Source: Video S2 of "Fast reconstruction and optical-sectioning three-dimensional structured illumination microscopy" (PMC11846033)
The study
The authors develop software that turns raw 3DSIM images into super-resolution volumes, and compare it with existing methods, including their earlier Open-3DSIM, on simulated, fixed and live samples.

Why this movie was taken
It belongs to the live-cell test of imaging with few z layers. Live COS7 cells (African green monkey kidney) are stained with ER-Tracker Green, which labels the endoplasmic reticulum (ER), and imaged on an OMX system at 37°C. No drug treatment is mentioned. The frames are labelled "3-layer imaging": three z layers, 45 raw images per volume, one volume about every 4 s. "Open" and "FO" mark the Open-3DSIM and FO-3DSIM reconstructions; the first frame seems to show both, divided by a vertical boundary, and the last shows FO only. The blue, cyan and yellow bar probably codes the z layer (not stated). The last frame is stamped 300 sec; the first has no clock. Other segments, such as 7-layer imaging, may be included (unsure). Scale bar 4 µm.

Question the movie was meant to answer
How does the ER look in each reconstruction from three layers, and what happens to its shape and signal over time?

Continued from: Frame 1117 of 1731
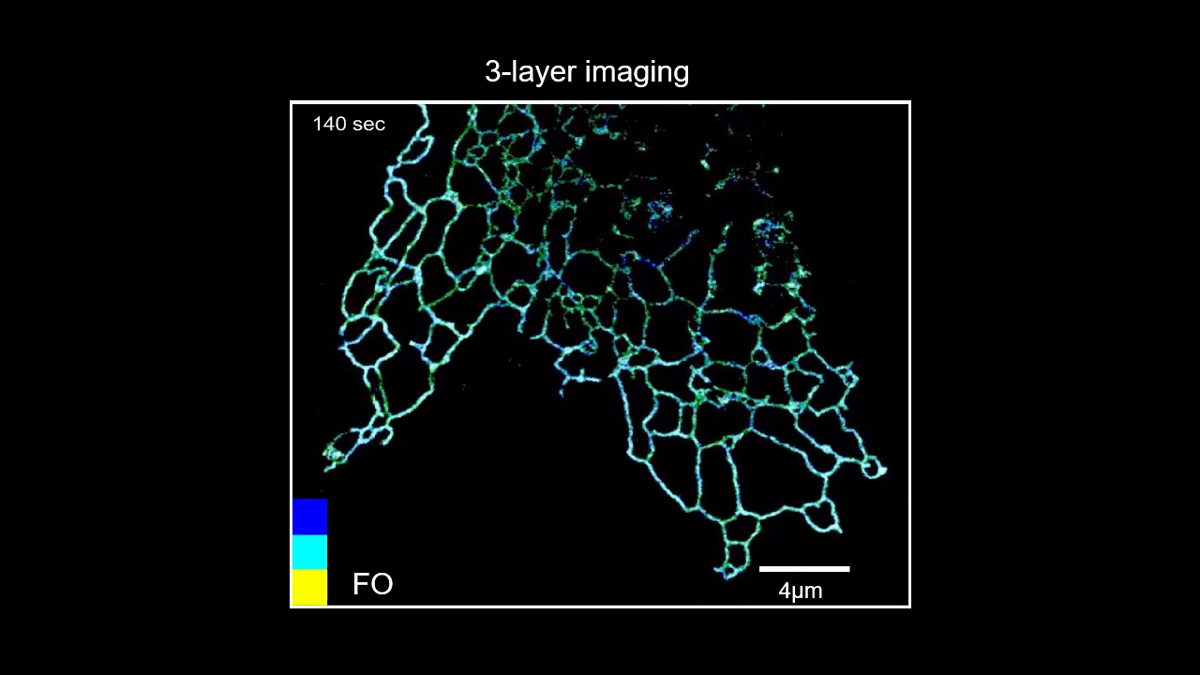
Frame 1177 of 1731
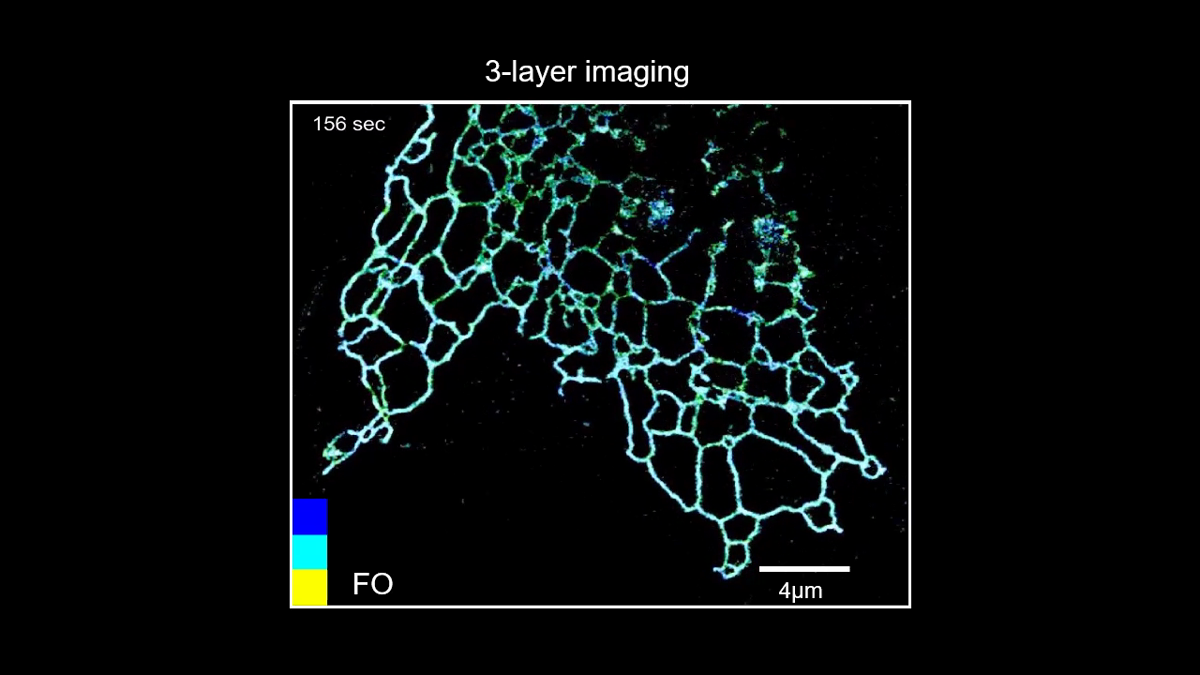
The ER reconnects locally while its wider network holds its shape. In the smaller protrusion, the cross-tubule lost from view at 132 s again faintly spans from the diamond-shaped mesh to the inner edge by 156 s, dividing the space beneath, and its new part again carries the other end-layer coding. The stub may have extended and fused, as atlastin permits in other cells, but a thin neck becoming detectable again fits better. A few small meshes along that protrusion's outer side also shift shape, fitting sliding junctions.

Most tubules look thicker and more continuous at 156 s, including the crowded interior. Specks appear outside the cell at the same time, and brightness dips slightly at 152 s, so stronger display scaling of a weaker signal is likelier than dye recovery or swelling. The two formerly intense patches brighten too, but remain speckled. The interior blind-ended tubules barely move, suggesting anchored tips or strands continuing outside the sampled layers rather than active growth.

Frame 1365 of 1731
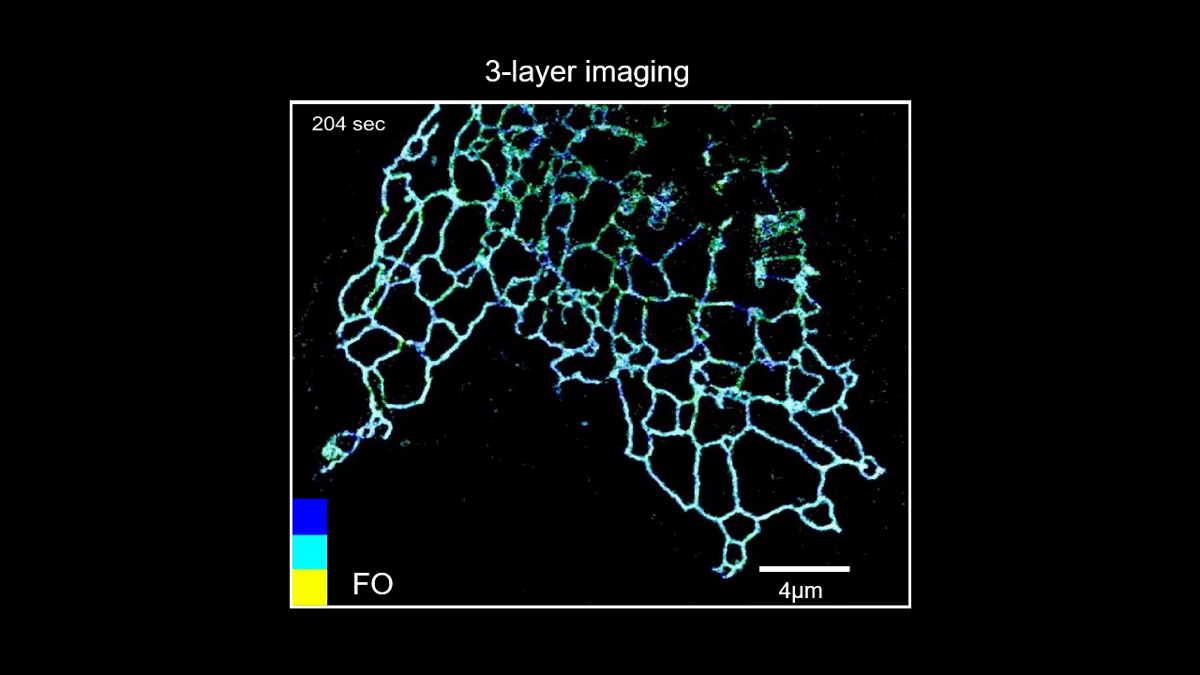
The ER stays connected from 156 to 204 s while individual meshes change slowly, as expected of a peripheral network under tension. In the larger protrusion, the triangular loop at the corner of the large mesh has shrunk to a tiny ring of about 0.03-0.06 µm² and now stops shrinking, staying open through 204 s, so small loops do not always collapse. On the outer strand of the smaller protrusion, an elongated loop contracts by about a third and becomes rounder, leaving a short blind-ended spur at its far corner. Near that protrusion's tip, two side-by-side strands stay separate.

From about 180 s, many tubules in both protrusions and the interior take on more of one end-layer coding, while the whole network shifts together by about 0.1-0.2 µm over roughly a minute. This suggests slight drift of the cell or focus. The fringe showed no comparable coding change during the early breakup, which makes focus drift a less likely cause of it.

The formerly intense column spreads into a ragged, box-like speckled frame, and the other patch gains a curved lower rim. Membrane may be loosening into strands there, but the straight edges and scattered specks also suggest reconstruction artefact. The interior blind-ended tubules still hardly move relative to their neighbours.

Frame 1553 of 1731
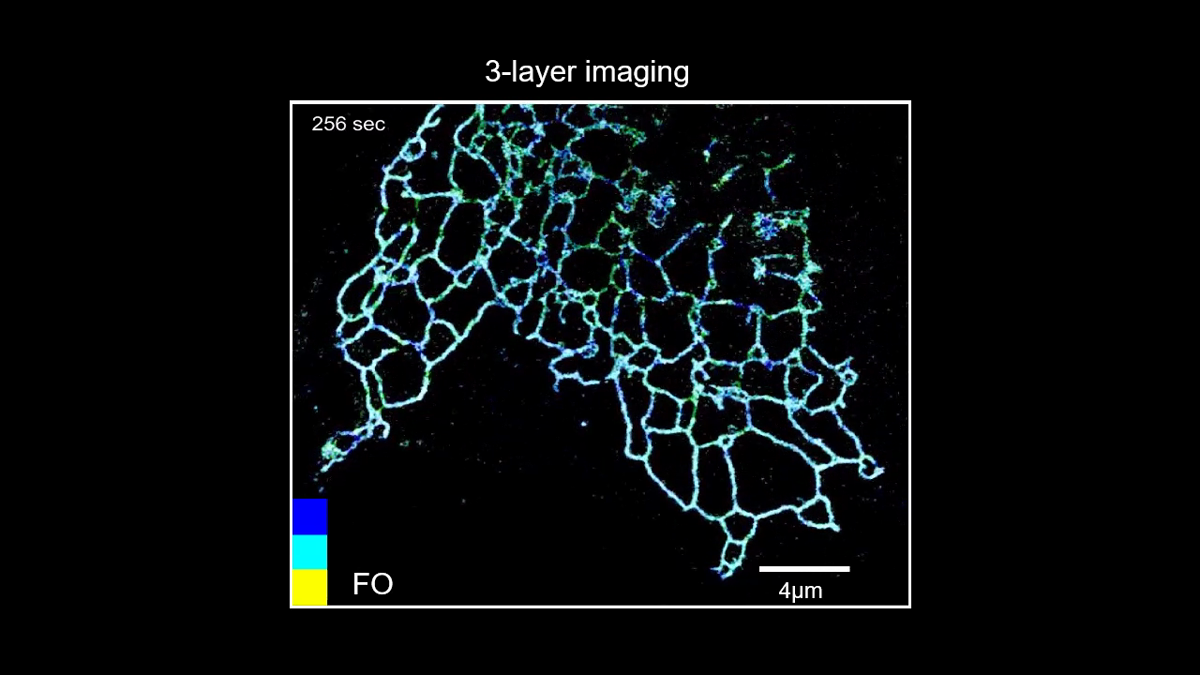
The ER remains one connected network from 204 to 256 s, and its slow changes look like junctions sliding under tension. The clearest occur in the smaller protrusion: a kinked tubule near the outer edge straightens into an almost level bridge, while the narrow loop hanging from it becomes more closed at the top and its link to the bridge dims to faint specks. Tension may be drawing that link thin, or it may be leaving the sampled layers. Nearer the tip, the lower side of the diamond-shaped mesh likewise thins where it meets the cross-tubule to the inner edge, and by 256 s it almost ends free. Farther along the outer strand, the already oval loop shrinks by a further third, as expected when tubules shorten.

In the larger protrusion, the tiny ring at a corner of the large mesh stays open without shrinking further, and most surrounding meshes hold their shape. The box-like frame in the former intense column loses much of one side and becomes separate speckled pieces, strengthening doubt that its earlier outline was real membrane. Specks outside the cell increase, suggesting a weaker signal, but no second widespread breakup follows.

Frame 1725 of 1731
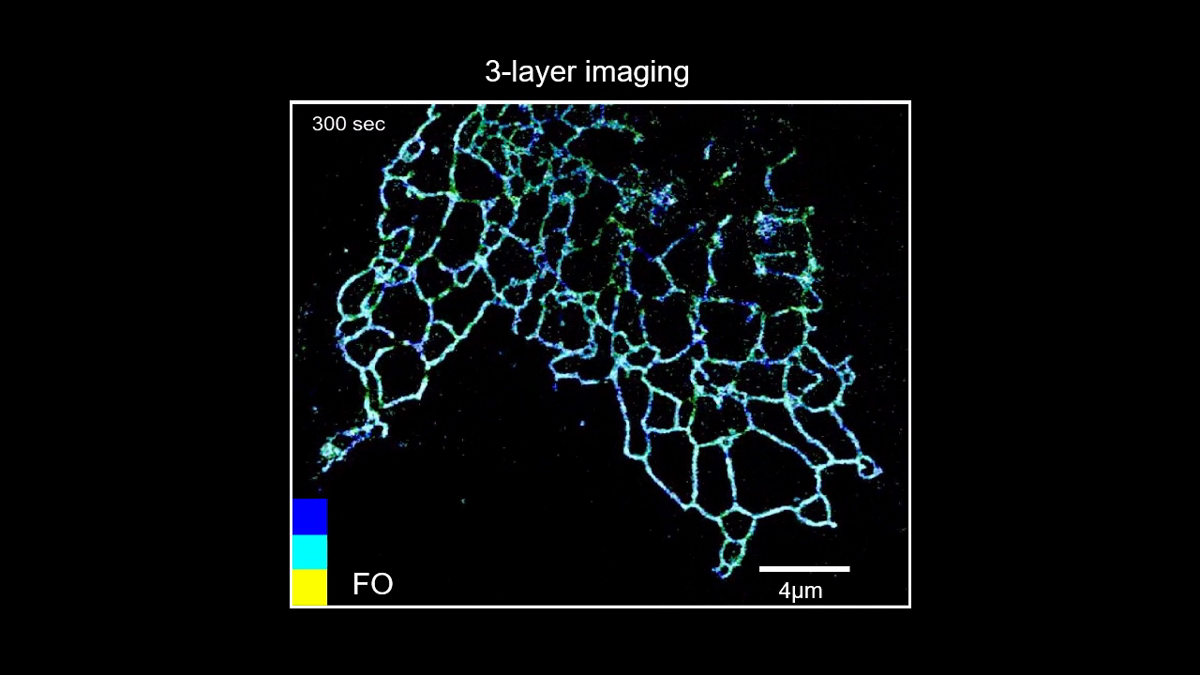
The ER ends the recording still connected in both protrusions, with slow local rearrangement at the fringe. In the smaller protrusion, the faint link between the bridge and the narrow loop disappears by about 276 s and stays absent, fitting tension-driven thinning and separation, although an undetected neck remains possible; the loop remains as an arch anchored on the outer strand. The lower side of the diamond-shaped mesh also ends free from about 268 s and curls into a hook that persists to the end. The diamond's other side ends in a gap at 300 s, too late to tell retraction from flicker. At the larger protrusion's tip, the small loop keeps its size.

In the crowded interior, the arched tubule between two large meshes fades to specks from about 276 s and is largely gone by 300 s. Neighbouring strands also become granular, so weakening label or drift out of the sampled layers is likelier than selective breakage. The formerly intense patches remain speckled. Over five minutes, three layers therefore track the thin fringe reasonably well after the early reversible breakup, but support less confidence about the interior. Gradual bleaching probably contributes, though display scaling prevents measuring it.

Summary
The ER at the thin edge of this COS7 cell is a connected set of tubules joined mostly at three-way junctions. In other cells, reticulons and REEPs curve the tubules, atlastin fuses them, and motors and membrane tension rearrange them. At 0 s the network looked intact, with two intensely labelled patches, at least one probably containing crowded tubules. Within 8 s one blind-ended tubule crossed a mesh and attached while a neighbouring one retracted. By 12 s the first gaps had opened, and by 24 s the fringe ER had broken into beads and short, thickened pieces along its old routes, while the interior and patches dimmed. It rejoined from about 36 s and was nearly continuous by 56-64 s, with tubules as thin as before, but the patches stayed speckled. From 64 to 300 s the fringe stayed connected while junctions slid and loops contracted; one loop closed at about 112 s, another shrank to a tiny ring and persisted, and a few links disappeared or reappeared. The whole network drifted slightly. The crowded interior became more granular, and one arched tubule was largely lost after 276 s. Weakening label or axial drift probably contributed.

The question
The movie answers this partly. Frames 245-593 compare one held time point, the 0 s volume. Open shows more fine interior strands, but also haze. FO removes the haze and preserves most fringe meshes, but breaks dim strands and some isolated fringe tubules. Without an independent reference, neither view can be called the truer one. Only FO is followed over time. Frames 637-681 show the breakup, frame 833 the recovery, and frames 997-1725 slow reshaping of a largely connected fringe. Signal fell early in the patches and later looked granular in the interior, but likely display scaling and focus drift prevent measuring dye loss.

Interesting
1. The fringe ER's breakup reversed within about 40 s. At its height the detected length had fallen by about 40% but the labelled area by only about a sixth, and surviving stretches were about a quarter wider, narrowing again on recovery. That favours transient beading, with necks too thin to detect, over bleaching or focus; the fringe's depth coding hardly changed. Light stress, calcium or an osmotic change could be the trigger, but none was measured. Osmotic ER swelling is known to be reversible in cultured cells, including COS-7 (PMC6733880). Confidence in a real shape change is moderate, since a reconstruction could exaggerate gaps. Imaging lumenal and membrane markers with a calcium sensor, varying light dose and using focus beads would test this; photobleaching would test continuity.

2. The two intense patches never regained their compact, intense signal after the network recovered, although their displayed brightness partly returned. Crowded tubules may have dispersed or left the sampled layers, or their dye may have bleached. I am confident of the loss of the intense cores, not its cause. Deeper stacks with a genetically encoded ER marker would help.

3. Several fringe polygons and blind-ended interior tubules kept nearly the same places relative to their neighbours through 300 s, while the network as a whole drifted by about 0.4 µm and other loops contracted. Microtubules or organelle contacts may anchor them; this is a guess, and some ends may continue outside the sampled layers. Co-imaging microtubules, mitochondria and endosomes, then depolymerising microtubules with nocodazole, would test it.

